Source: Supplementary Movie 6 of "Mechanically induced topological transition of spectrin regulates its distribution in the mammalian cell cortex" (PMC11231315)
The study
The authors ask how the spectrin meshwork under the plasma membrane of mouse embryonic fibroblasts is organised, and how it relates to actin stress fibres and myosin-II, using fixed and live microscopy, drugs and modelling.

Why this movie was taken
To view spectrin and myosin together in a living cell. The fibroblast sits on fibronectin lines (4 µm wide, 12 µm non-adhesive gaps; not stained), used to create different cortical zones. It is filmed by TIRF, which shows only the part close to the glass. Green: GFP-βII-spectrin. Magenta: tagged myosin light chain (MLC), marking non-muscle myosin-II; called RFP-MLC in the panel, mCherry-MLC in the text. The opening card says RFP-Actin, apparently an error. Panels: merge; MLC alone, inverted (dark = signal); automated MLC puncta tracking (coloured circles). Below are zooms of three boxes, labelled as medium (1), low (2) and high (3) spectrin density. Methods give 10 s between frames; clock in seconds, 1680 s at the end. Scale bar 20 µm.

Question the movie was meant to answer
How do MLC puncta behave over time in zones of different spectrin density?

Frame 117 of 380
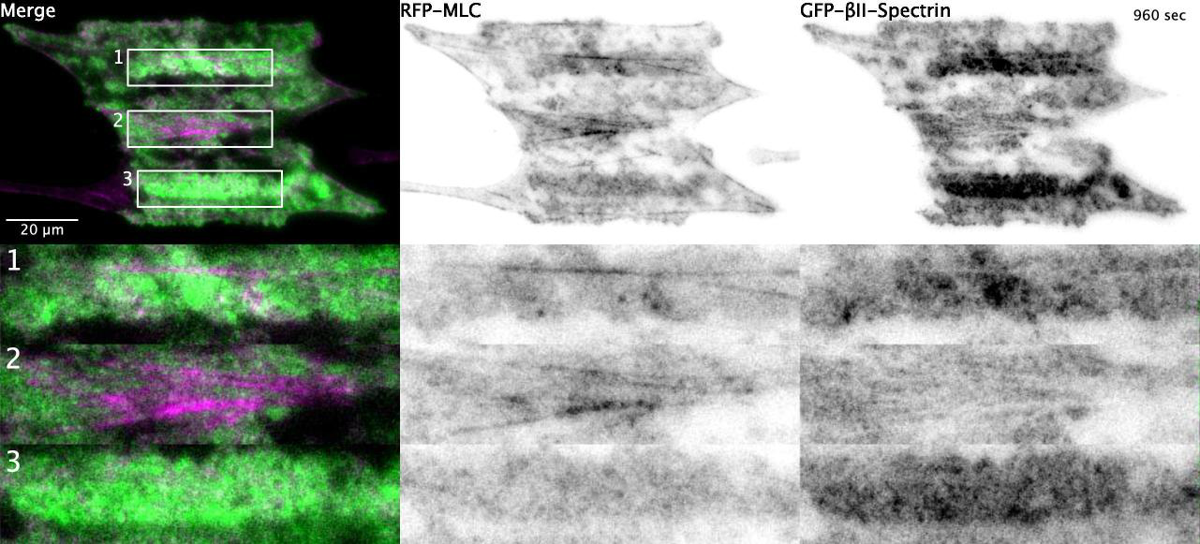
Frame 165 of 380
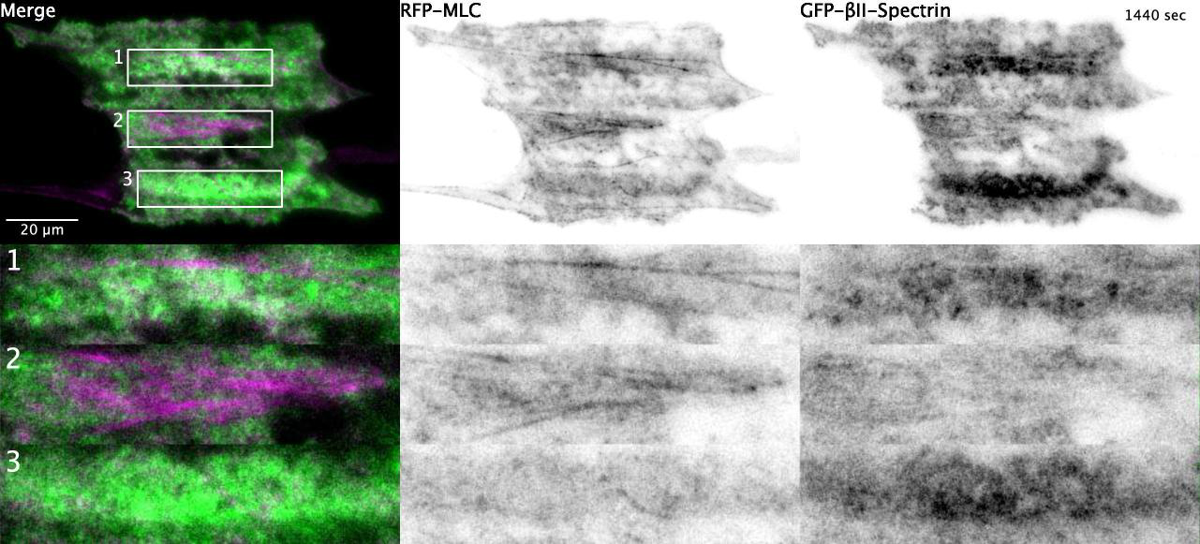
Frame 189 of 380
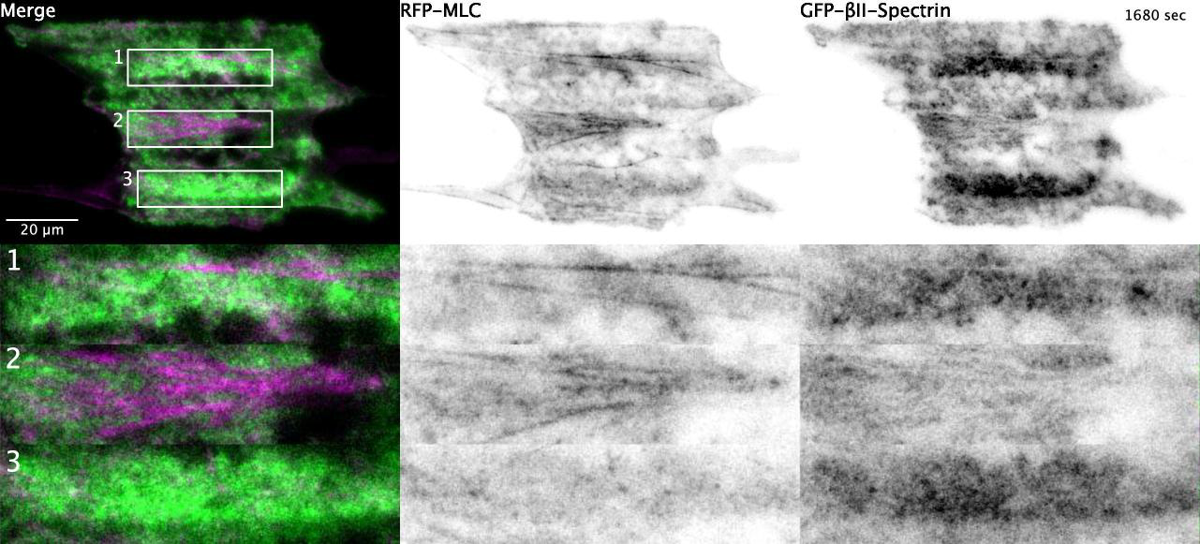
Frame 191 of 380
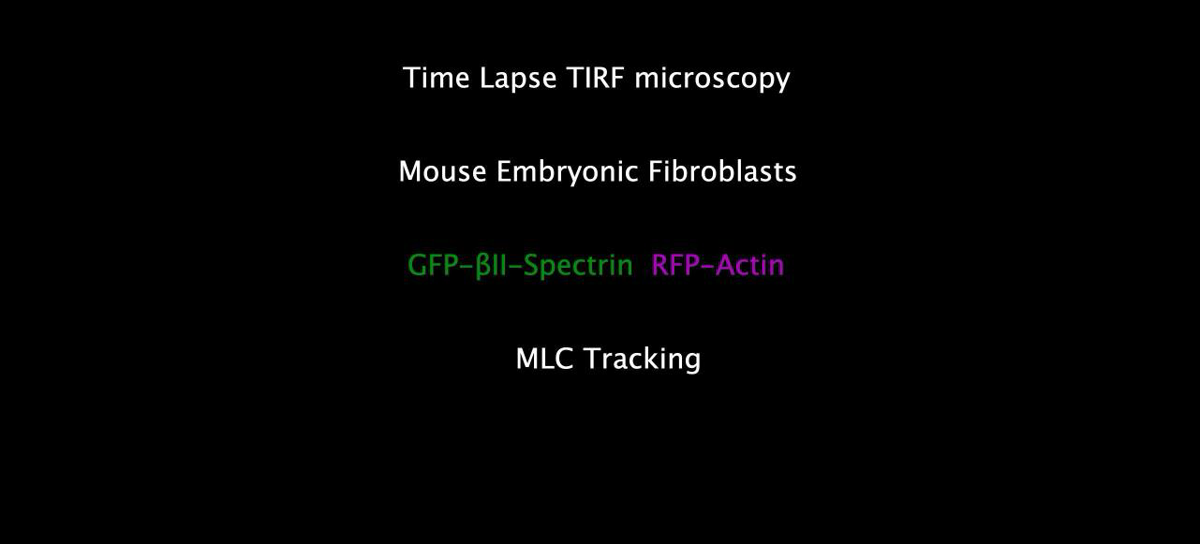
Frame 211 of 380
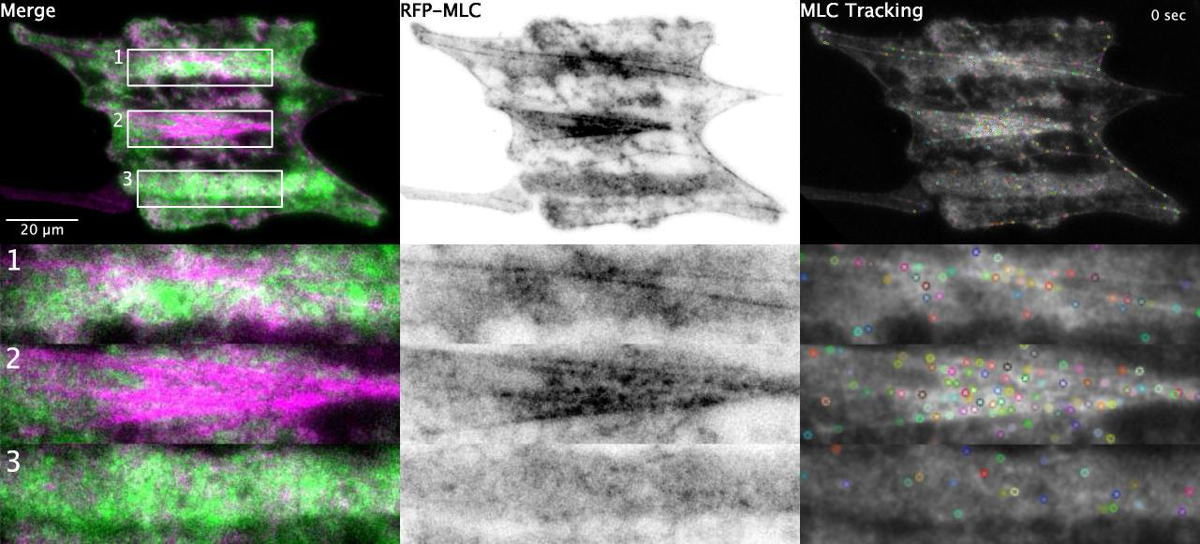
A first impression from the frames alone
Spectrin rises and falls before myosin peaks during the pulse. Seen, as measured in the notes: βII-spectrin in the strip rises by about half, peaks near 1120-1180 s and falls while MLC is still climbing to 1210-1270 s. A simple approach of the cortex to the glass would lift both together. Inference: spectrin-bearing cortex may arrive first and then be displaced or diluted as myosin and actin build, or both may follow an upstream actin or RhoA event with different delays. This is one event in one cell.

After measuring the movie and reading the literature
Spectrin peaks before myosin in one spot
In one event in one cell spectrin levels off about one to one and a half minutes before myosin peaks, although both begin to rise together, and only 8 of 68 other myosin rises in the same cell show a spectrin lead of 40 seconds or more while 12 show the opposite.

Not testable first: the movie has no membrane marker, RhoA sensor or blebbistatin arm, and no other movie of the paper shows MLC in living cells. So cause is untested, and the event is one in one cell.

The strip below the medium-spectrin zone is dark in TIRF until about 900 s, then fills while a myosin patch enters it. The reader's timing holds: spectrin peaks at 1150 s and MLC at 1240 s, a gap of 90 s (60-110) in the zoom and 60 s (40-80) in the full view of the same data. Cross-correlation gives less, 40-70 s. Frame repeats, fading and drift do not explain it.

Three results narrow it. The proteins begin together, near 1000 s in the core; until 1100 s they climb alike, and afterwards MLC rises almost alone. Spectrin has barely fallen when MLC peaks, 4-17% in local windows, so 'rises and falls before' overstates it: it plateaus before. And the gap depends on place: about 110 s at the left, 20 s at x232, reversed at x236, because the spectrin maximum and the closing dark gap march rightward.

I first took that march for the cause. A direct test went against me: in windows moving at any speed from 0 to 0.08 px/s MLC still peaked 50-150 s after spectrin, 36 of 36, and neighbouring spectrin hardly flows. Motion modulates the lag but does not make it. I now favour two overlapping processes, at about 0.55: spectrin-bearing cortex fills the gap and brings MLC with it, then a localised contraction adds MLC. Another gap, at about 1300 s, fills with both channels together and no late MLC phase, which fits, but it is a single comparison and a third region had a different ratio. Slight displacement of spectrin by myosin remains possible (0.2).

The lead is not general. Of 68 other merged MLC events, spectrin leads by 40 s or more in 8 and trails by that much in 12; in spectrin-poor places 1 and 4 of 22. Slower detrending gives 5 vs 8 of 49 and 1 vs 7 of 34. The method recovers this event and a planted 80 s lead. That meets the reader's refutation test for a general sequence, in this cell.

The paper reports that MLC pulses move spectrin and transiently change its density (Fig. 7D; Supplementary Fig. 9) but measures no lag. PMC7547731, opened, already shows spectrin moving with actomyosin nodes without colocalising. What is left is the peak order in one gap-filling event, of modest interest.

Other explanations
1. Sideways motion of a spectrin patch alone makes the lag. FOR: diagonal kymograph, column-dependent timing. AGAINST: lag survives at every speed tried, 36 of 36 windows. About 0.1.
2. Myosin displaces or dilutes spectrin. FOR: 4-17% spectrin below its peak at the MLC maximum; paper's Fig. 7D fenestration. AGAINST: small, and most spectrin remains; spectrin stops rising about 1 min before MLC peaks; any window whose maxima differ in time gives some drop. About 0.2.
3. Fixed biochemical order or common RhoA/actin trigger with different delays. FOR: the local gap exceeds noise. AGAINST: shared onset; place-dependent gap; other MLC events: >=40 s lead 8 of 68, trail 12 of 68, median -7.5 s; spectrin-poor 1 of 22 lead, 4 of 22 trail. With slower detrending 5 of 49 vs 8 of 49 and 1 of 34 vs 7 of 34. Same code recovers this event at 70-80 s and a planted 80 s lead at 80 s. A RhoA sensor test cannot be run. About 0.05.
4. Pure approach to the glass with one common time course. AGAINST: the late MLC-only phase. About 0.05. Remaining 0.05: unknown.
5. Bleaching, drift, frame repeats: rejected.

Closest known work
Nearest: PMC7547731 (opened), same group, MEFs, live TIRF. Spectrin moves in coordination with actin nodes without colocalising, including GFP-spectrin with RFP-MLC after blebbistatin washout (Fig. 4f); under compression spectrin clears and actin polymerises later while a membrane marker stays continuous. What is left as new: one spontaneous gap-filling event in which spectrin plateaus 60-100 s before MLC peaks.
PMC11231315 (source, opened): pulses transiently change spectrin density; no lag.
PMC7710677 (opened): in U2OS cells Rho responds within seconds and myosin over minutes, lags by cross-correlation; no spectrin.
PMC10328500 (opened): Drosophila beta-H-spectrin and myosin compete for F-actin and could alternate in constriction cycles; different spectrin and tissue, and the proposed order is spectrin binding as myosin leaves.
PMC7403717 (opened): beta-H-spectrin ratchets pulsed constrictions, co-localises with myosin; no lead in passages read.

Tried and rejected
Motion-only explanation: guided ridge window left a 110 s offset; unguided windows left 50-150 s in 36 of 36. Rightward slope of MLC peak time came out 6.0 s/px (CI 5.0-6.6), but it rests on the first column (1030 s); the other nine are 1200-1240 s, so I claim no MLC march. My earlier '160 events' were tiles, which share pulses; merged in space and time they are 68 other events, 49 or 34 with slower detrending. Neither medians (-7.5, -10, -20 s) nor tails support a general lead; the small negative median is within about two frames and I do not interpret it. Fast noise is shared between channels (tile r 0.22), which could pull lags towards zero, though the planted lead had independent noise and was recovered. Bleaching, drift, repeats: checks. One script crashed and was rerun. Five searches aimed at spectrin or its timing with myosin or at Rho pulses (19, 23) returned no paper stating this lag.

